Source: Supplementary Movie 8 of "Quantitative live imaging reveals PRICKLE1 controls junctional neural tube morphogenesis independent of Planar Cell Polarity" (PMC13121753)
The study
The authors use live imaging of transgenic quail embryos to study how cells form the junctional neural tube, between the regions of primary and secondary neurulation, and what the protein PRICKLE1 (PK1) does there.

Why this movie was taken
It compares the apical (dorsal) surfaces of junctional zone cells with and without PK1 knockdown. Lifeact-EGFP, which labels F-actin and outlines the cells, is shown in white. Embryos were mosaically electroporated at about the 1-somite stage; green marks electroporated cells, which according to the text carry membrane-mScarlet. Left panel: scrambled control miRNA. Right panel: miRNA against PK1 (PK1 KD). The text says imaging was from about the 5-somite stage and that the curved dorsal surface was projected onto a 2D plane. The field is probably the medial region; its orientation is not stated. Magenta arrowheads in the first control frame point at cells but are not explained. The printed clock runs from 0 to 78 min, with about 14 distinct frames (about 6 min apart). Scale bars 20 µm.

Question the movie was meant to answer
How do the apical surfaces of electroporated cells behave over time in control and PK1 knockdown tissue?

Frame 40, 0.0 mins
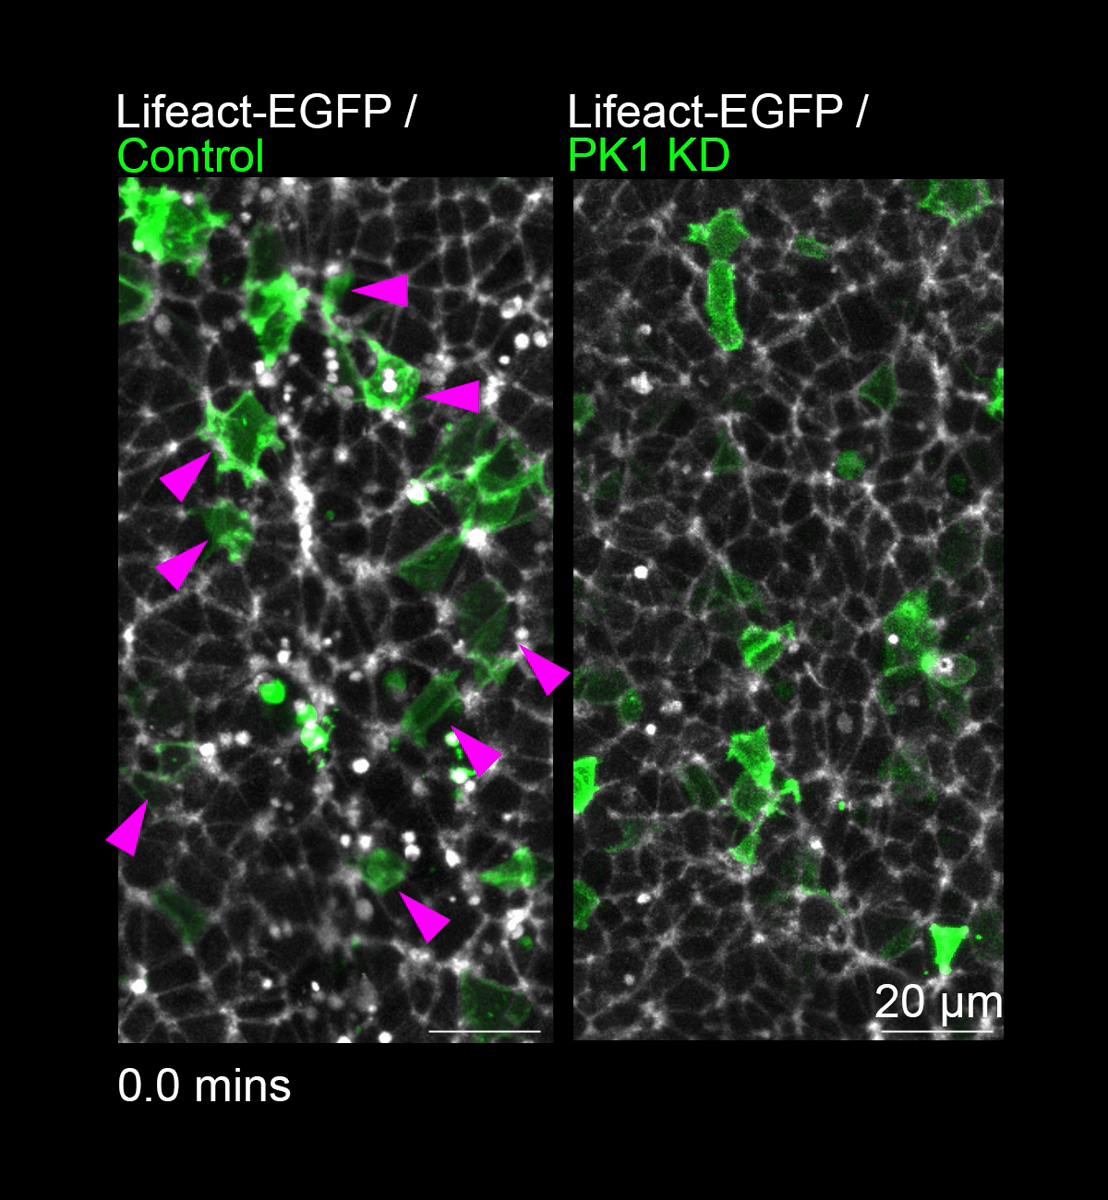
This is the dorsal epithelium of the quail junctional zone, where the trunk neural plate meets the region of secondary neurulation. Its cells are joined at their apical sides by adherens junctions backed by actomyosin, which Lifeact-EGFP reveals as a polygonal mesh. Earlier work in chick embryos suggests that junctional neurulation combines epithelial folding with ingression: medial cells shrink their apices, loosen their junctions and move inward. PK1, a core planar cell polarity protein, is needed there, possibly to organise contractility or junction remodelling. Mosaic knockdown now asks whether a cell lacking PK1 can still shrink its apex and leave the surface among largely unmodified neighbours.

At the start, electroporated cells in both tissues still occupy the surface, with apices ranging from small to broad and some edges drawn into points where cells meet. The eight marked control cells are probably ones to follow. Control tissue also has a dense actin streak between cells, perhaps a contractile seam or groove near the midline, and more bright round bodies, possibly blebs or shed fragments. The knockdown tissue has a more even mesh, but one frame cannot separate a PK1 effect from differences in embryo, stage or position. Shrinkage and ingression remain to be shown.

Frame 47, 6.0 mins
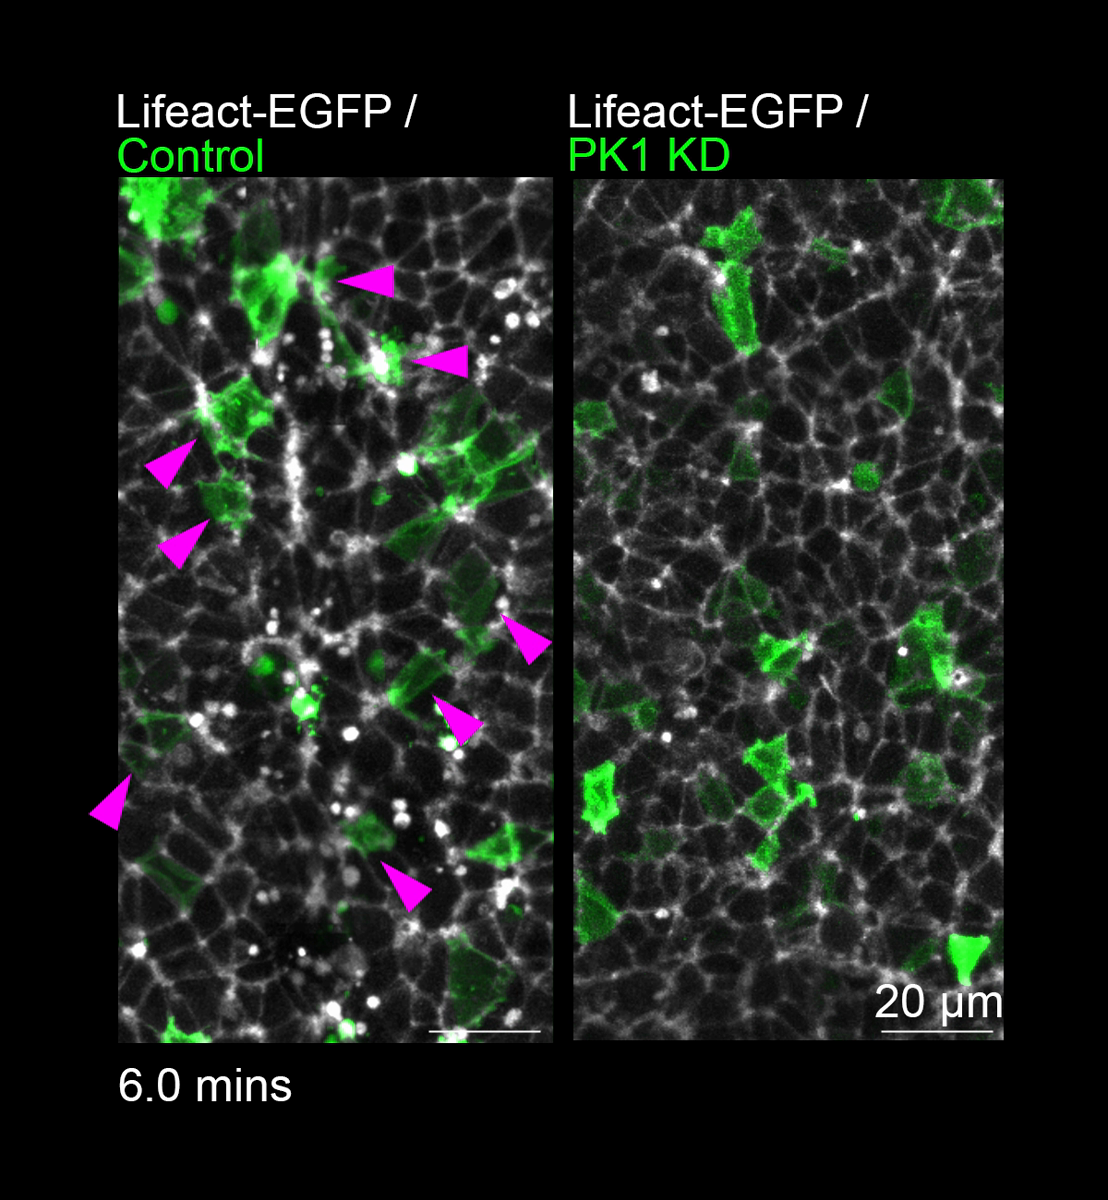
Control cells have begun to remodel, but most still hold a place at the surface. The clearest candidate for apical constriction is a marked cell beside the upper end of the actin seam. Its broad outline has become smaller and more compact, with bright F-actin over it, although bright bodies lying on it blur the boundary. The other marked cells change little. The arrowheads move with them, confirming that these are tracked cells.

The seam persists, so it is probably a stable contractile boundary or fold. Farther along it, a rounded electroporated cell dims as an F-actin arc curves around it, perhaps because it is sinking, though rounding or dying could look similar.

Most electroporated PK1-knockdown cells keep their apical size. An actin arc also becomes clearer beside one of them, so arcs alone do not distinguish the tissues. Six minutes is too short to show a PK1-dependent difference.

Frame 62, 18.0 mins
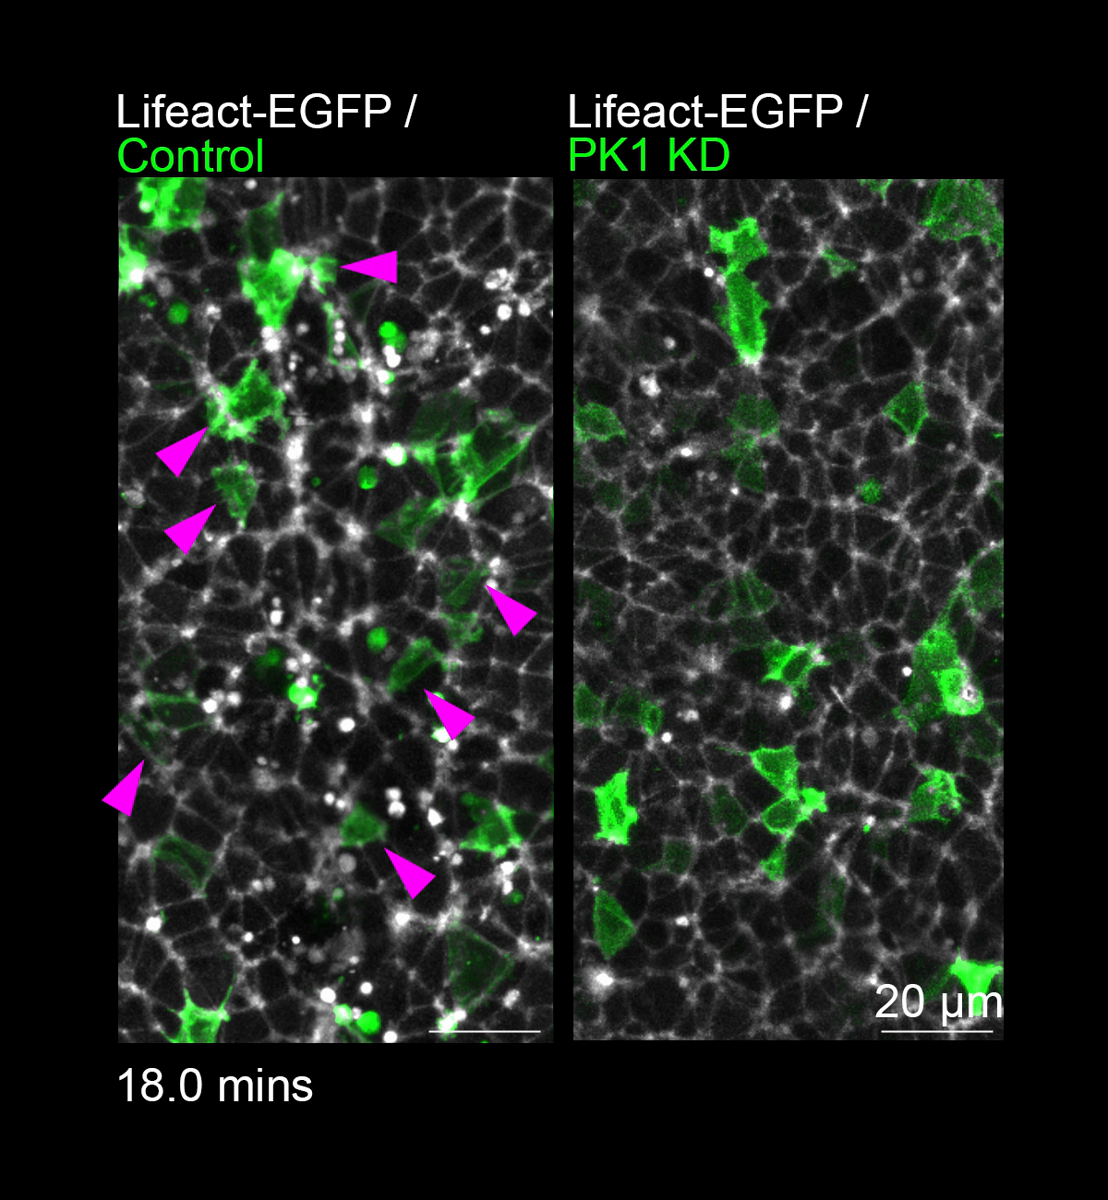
Some control cells are now shrinking their apices, and one has lost its recognisable place at the surface. The candidate beside the upper end of the seam first became a cluster of rounded, membrane-labelled lobes, then left only a few round bodies. That fits rapid constriction followed by ingression, but the fragments also allow blebbing or death; a surface projection cannot show where the cell body went. More convincingly, the marked cell farther along the same flank becomes smaller without breaking up, and the smaller marked cell across the seam narrows to a taper, as actomyosin tension would predict.

The seam persists as a dense, slightly beaded actin band that now meets a transverse line of junctional actin, so it belongs to a wider contractile network. Control cells on its two flanks are drawing closer together, which suggests that it lies near the midline on which the tissue converges. The earlier actin arcs have weakened in both tissues, so they were short-lived.

Most PK1-knockdown cells keep broad apices. One small round labelled body dims and looks smaller, perhaps because it is slipping out of the projected surface rather than constricting. The contrast is emerging but unproven.

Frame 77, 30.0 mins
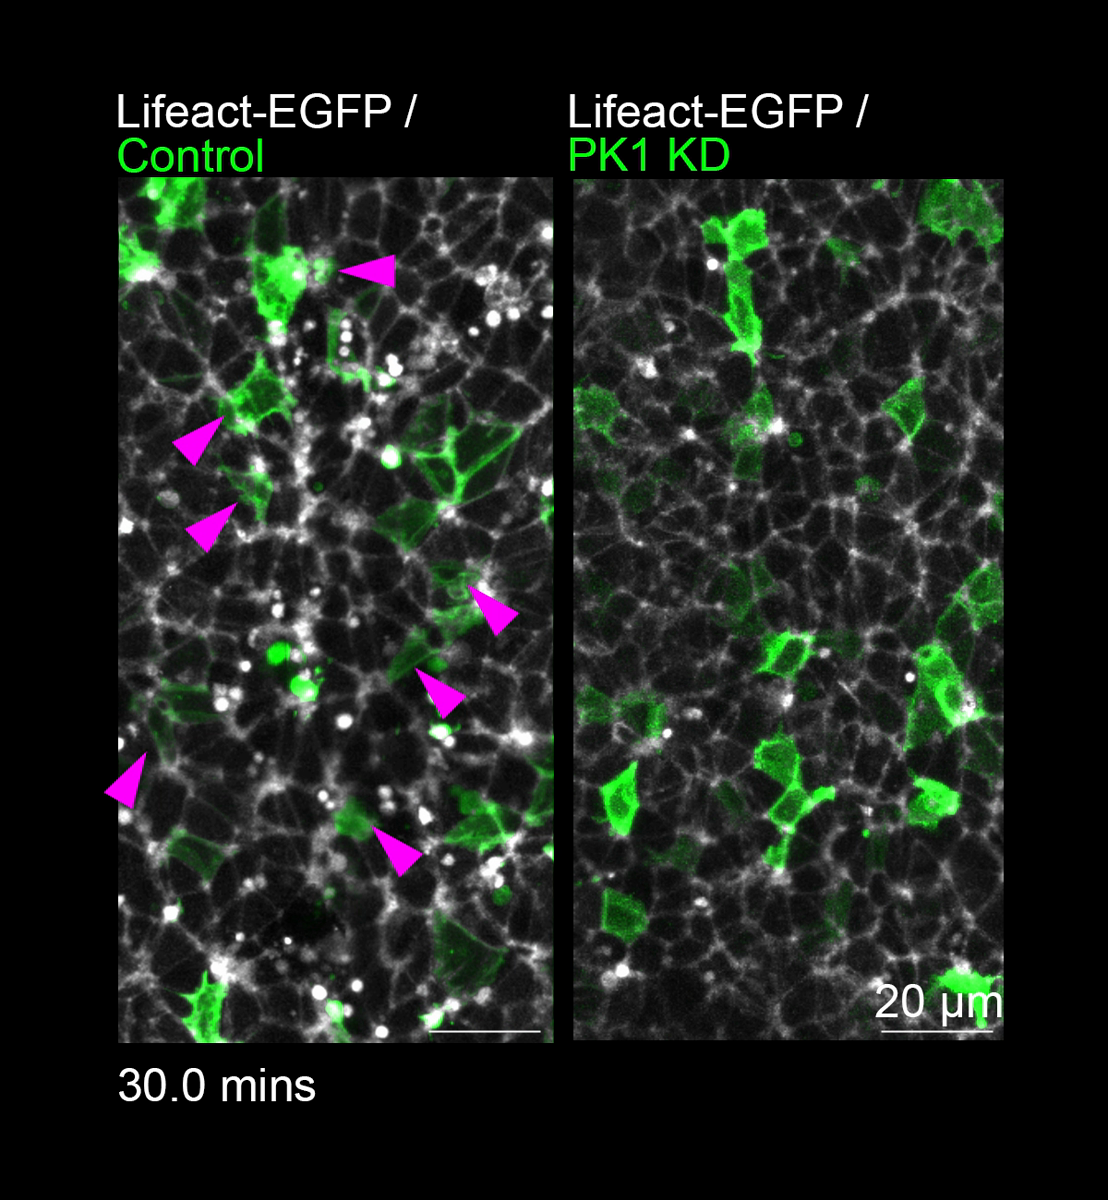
Several marked control cells keep giving up apical surface, and they do so gradually and individually. The small one beside the seam narrows from a polygon to a wedge, one on the opposite flank tapers, and the one near the midline shrinks; each has lost about a quarter to a third of its starting area. The one farthest to the side thins to a strip. Tapering suggests that some edges shorten faster than others, probably under uneven junctional actomyosin tension, rather than a ring closing evenly. Cells ingressing at the mouse primitive streak also shrink their junctions asynchronously (PMC10171865). Unmarked electroporated control cells nearby, including large triangular ones, stay broad, so constriction is selective.

PK1-knockdown cells are not inert. Several redraw their outlines, one going from a triangle to a blunter polygon, while most hold a similar area. They can evidently still remodel junctions; sustained shrinkage may be what they lack. However, one narrows beside a new patch of F-actin, so any block is incomplete. Small round labelled bodies are poor evidence in either tissue: the knockdown one drops out and faintly returns, and the control one that had dimmed brightens again, as bodies moving through the projected surface would.

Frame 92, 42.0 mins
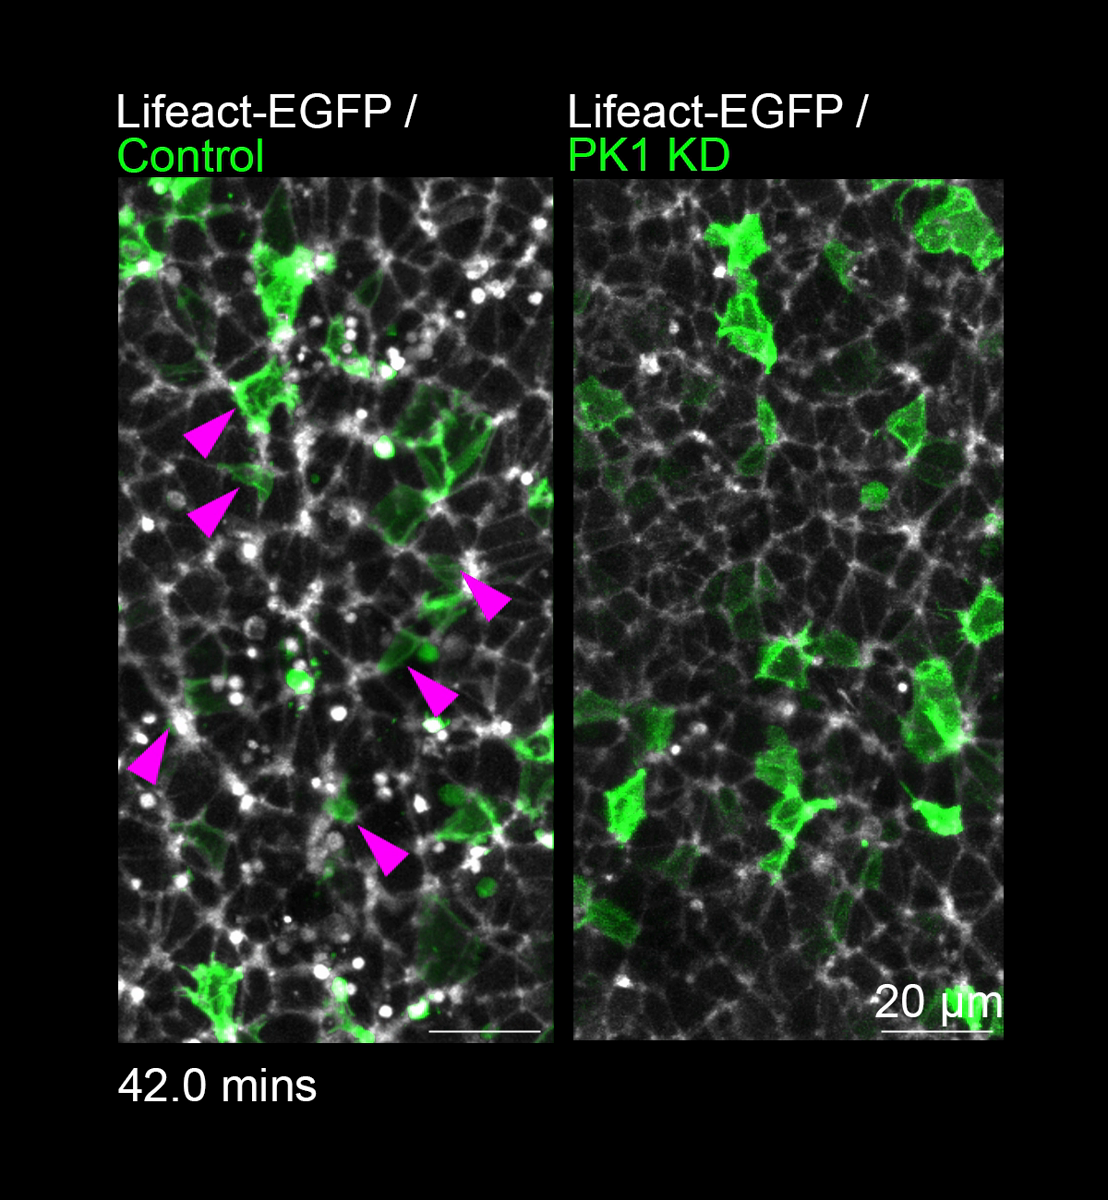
Control cells are now carrying constriction through to near-complete loss of their apices. The clearest case is the marked wedge farthest to the side: it thins to a sliver, then little of it remains except a dense F-actin focus where neighbouring cell edges meet. Actomyosin probably pulled its junctions together while neighbours closed over the gap, as expected for ingression, though its cell body cannot be followed below the surface. On the opposite flank another marked cell dwindles beside a similar focus, and the midline cell is down to about half its starting area. Rates differ: the remaining wedge changes little in this interval, and the larger seam-side cell shrinks slowly, having lost about a third since the start. A large triangular cell near the seam narrows, while another farther along the flank stays broad.

The control sheet converges as its cells constrict. Two labelled cells on opposite sides of the seam were about 33 µm apart at 12 min and are now about 26 µm apart, whereas two pairs across the knockdown field close by only about 1.5 µm, from 57-58 µm.

Most PK1-knockdown cells remain exposed, and one elongated cell even widens. Yet one compacts between 30 and 36 min into a dense teardrop about half its earlier area, and another narrows after its F-actin patch disperses, so knockdown does not abolish shrinkage. The round labelled body brightens again at the same size as at the start.

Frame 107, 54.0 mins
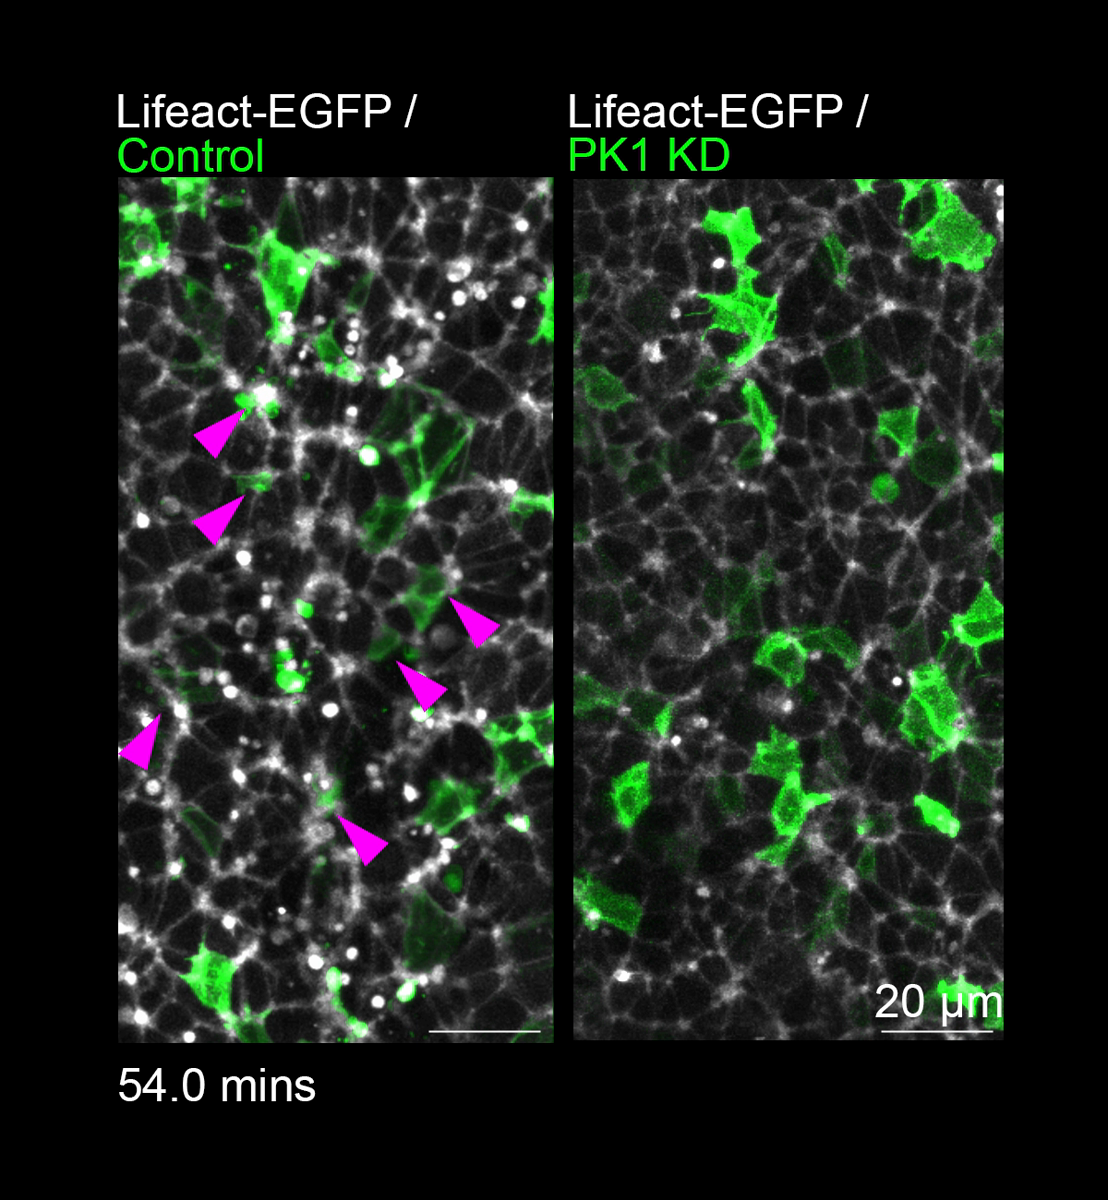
Control cells keep losing apical surface, and one that had been shrinking slowly now collapses abruptly. The larger marked cell beside the seam had lost about a third of its area by 42 min; within the next 6 minutes it fills with bright F-actin and rounded lobes, then shrinks to a small cluster. This resembles the first cell's disappearance, so a cortical actin burst with blebbing may finish a slower constriction, although death remains possible. The smaller seam-side cell narrows more quietly, the remaining wedge shortens, and the midline cell blurs into an F-actin-rich patch. At the lateral focus, a membrane-labelled bead appears at 48 min and is gone by 54 min while the F-actin focus stays, consistent with a closed apex and a shed or sinking remnant. The marked cell on the opposite flank cannot be separated confidently from its electroporated neighbour, so I would not score it as shrinking.

PK1-knockdown cells mostly reshape without leaving the surface: one spreads with fine protrusions, another becomes squarer and a third arches. A few still narrow. The compact teardrop-shaped cell stays the same size rather than closing, so a strong shrinkage there has stalled short of disappearance.

